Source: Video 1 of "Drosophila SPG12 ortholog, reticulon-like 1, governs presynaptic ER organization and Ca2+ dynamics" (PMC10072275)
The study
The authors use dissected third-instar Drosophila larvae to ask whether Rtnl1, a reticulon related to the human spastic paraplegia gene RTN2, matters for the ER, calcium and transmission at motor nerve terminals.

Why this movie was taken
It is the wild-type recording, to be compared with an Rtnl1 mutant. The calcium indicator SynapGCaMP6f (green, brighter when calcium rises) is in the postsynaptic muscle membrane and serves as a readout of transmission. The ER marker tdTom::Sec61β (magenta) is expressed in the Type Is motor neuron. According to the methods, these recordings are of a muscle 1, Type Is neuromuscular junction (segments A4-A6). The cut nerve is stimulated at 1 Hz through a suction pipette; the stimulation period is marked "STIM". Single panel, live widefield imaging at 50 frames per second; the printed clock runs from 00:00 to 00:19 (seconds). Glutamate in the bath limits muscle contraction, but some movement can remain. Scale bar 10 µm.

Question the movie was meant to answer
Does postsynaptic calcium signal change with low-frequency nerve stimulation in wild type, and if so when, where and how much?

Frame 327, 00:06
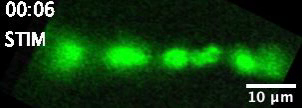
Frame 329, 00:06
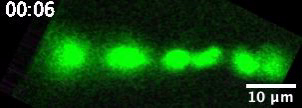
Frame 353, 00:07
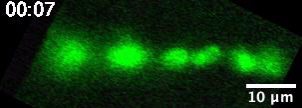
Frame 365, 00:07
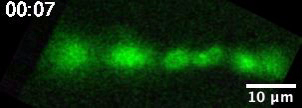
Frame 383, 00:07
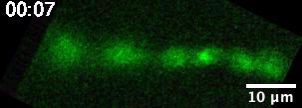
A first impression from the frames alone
One site lights up as the last evoked transient fades, then flares again for over a second. Frames: from about 7.4 s a compact spot brightens in the smaller middle bouton while every other bouton dims. It is clear in frames 383 and 400, weaker near 8.3 s, and bright again near 9 s (frame 457). No impulse-like response accompanies it. Knowledge: after a train, residual presynaptic calcium can drive delayed (asynchronous) release. ER uptake or release could shape this, which is the theme of the study. Inference: one active zone, or a small group, may release in a prolonged bout primed by the train. Similar spots occur before stimulation and late in the movie, so the link to the train is unproven, and the field is sliding at the time.

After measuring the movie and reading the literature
A recurring release hot spot, not train-specific
After three nerve shocks, one small spot on one fly nerve-muscle terminal glowed for about two seconds, but the same spot also glowed before the shocks and three more times long after them, once about as strongly, so it is best read as a known kind of spontaneous release hot spot.

The test that would tie this spot to the train came out against it. Ten sites were picked from rest periods alone; after the train, 0 of 10 exceeded all of their own rest windows of equal length. The spot's own post-train window (26.5) matches a later rest bout (26.9). Repeated trains, EGTA and a static marker could not be tested with these files.

What is seen is nonetheless real. The muscle side of this Type Is terminal responds to three impulses in every bouton. As the third response fades, the other boutons decay with a time constant of 0.39 s, but one spot in the smaller middle bouton turns upward at 7.3-7.4 s, dips near 8.2 s, peaks again at 9.0 s and is back near its neighbours by about 10 s. It is nearer 2 um than 1 um wide.

Focus is a serious worry, since the field is displaced from about 5.4 to 9.5 s and the spot partly covaries with two neighbouring places only in that period. But light summed over a wide circle rises 2.5-fold and falls again while the displacement only declines. Refocusing would mainly redistribute light. A small contribution remains possible.

The same place is active in four other bouts: one at the start of the movie and three after 11 s. The last, more than 11 s after stimulation and with the field still, lasts about a second. All four bouts fitted fade with a time constant of 0.30-0.38 s, so light lasting two seconds implies continued calcium entry, most simply several vesicles from one active zone or a few unresolved neighbours. That is inference; quanta are not resolved. Against the ordinary reading, the post-train episode is the longest and has the highest peak at the site, and a window chosen after the fact favoured the train.

The one other stimulated movie, the mutant, shows no such bout, but it releases less, so it is no control for priming. The source paper treats localised flashes as spontaneous release and counts them at rest; evoked traces average the whole NMJ, so this site is not analysed. Hot spots and bursts at single active zones are already described at this synapse, and are promoted by strong 30 Hz stimulation (PMC12034645).

Conclusion, for one spot in one recording: a real, recurrent release hot spot, most likely ordinary spontaneous activity that fell after the train. Priming by three slow impulses is unproven, not excluded.

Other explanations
1) Train-primed asynchronous release (first reader), about 0.12. For: timing, highest peak and longest bout; a second spot (173,58) also active at 7.9-9.6 s. Against: 0 of 10 sites exceed all their rest windows; only three impulses at 1 Hz; second peak about 2.4 s after the last response. A site that is already a hot spot could still be primed; one train cannot say. 
2) Refocusing during movement as main cause, about 0.05. For: registered field edge displaced from about 5.4 to 9.5 s; site and bouton 5 correlate 0.76, and with bouton 3 0.42, in 7.9-9.6 s, against 0.13 and -0.32 after 10 s, so some shared focus contribution is possible. Against: integrated light rises 2.5-fold and falls while displacement only declines; bouton 1 does not follow (r 0.06); bouts recur with a still field. The decisive test, a static membrane marker, is absent. 
3) Slow postsynaptic calcium or store release in muscle, about 0.04, untested. 
4) Noise, saturation, compression or display scaling: about 0.01; first peak is unsaturated and persists for many frames.

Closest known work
Nearest: PMC12034645 (opened). Same larval NMJ, postsynaptic GCaMP5; hot spots of spontaneous release at single active zones or clusters, with sub-second bursts and longer high-activity states; 30 Hz for 1 min promotes them and lengthens bursts, while a 2 s tetanus activates many low-activity zones. Same: localised repeating release at rest. Differs: far stronger stimulation; unstimulated zones there gave only two or three sub-second successive events. What is left as new: only the unproven idea that three 1 Hz impulses prolong a bout. Others: PMC7224696 (opened): asynchronous release is normally under 5% of fusion after single impulses here and asynchronous release lasts hundreds of ms, which argues against priming. PMC8752601 (opened): evoked and spontaneous sites differ in position and strength; no post-train bouts in passages read. PMC10030884 (opened): spontaneous versus evoked at single synapses; no burst match in passages read. PMC9846329 (opened): review of single-zone imaging. PMC10072275: source, opened.

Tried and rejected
Whole-NMJ event counts first seemed to rise after the train (3.08 vs 2.00 and 2.10 per s), but 6 of the 8 'post' events begin exactly at the analysis start and are evoked decay; residual glow may also hide weak new events. V3/V4 gave events of 2-5 s, but the V3 traces wander slowly and change in step, suggesting movement or focus; not counted as matching bouts. The post hoc 2.2 s window favoured the train; the independent site-and-window test did not. The threshold run at 6.84-9.44 s in a check starts inside the evoked response, so I date the bout from about 7.4 s. First registration run crashed and was repeated. A search for Astacio 2022 did not find it.

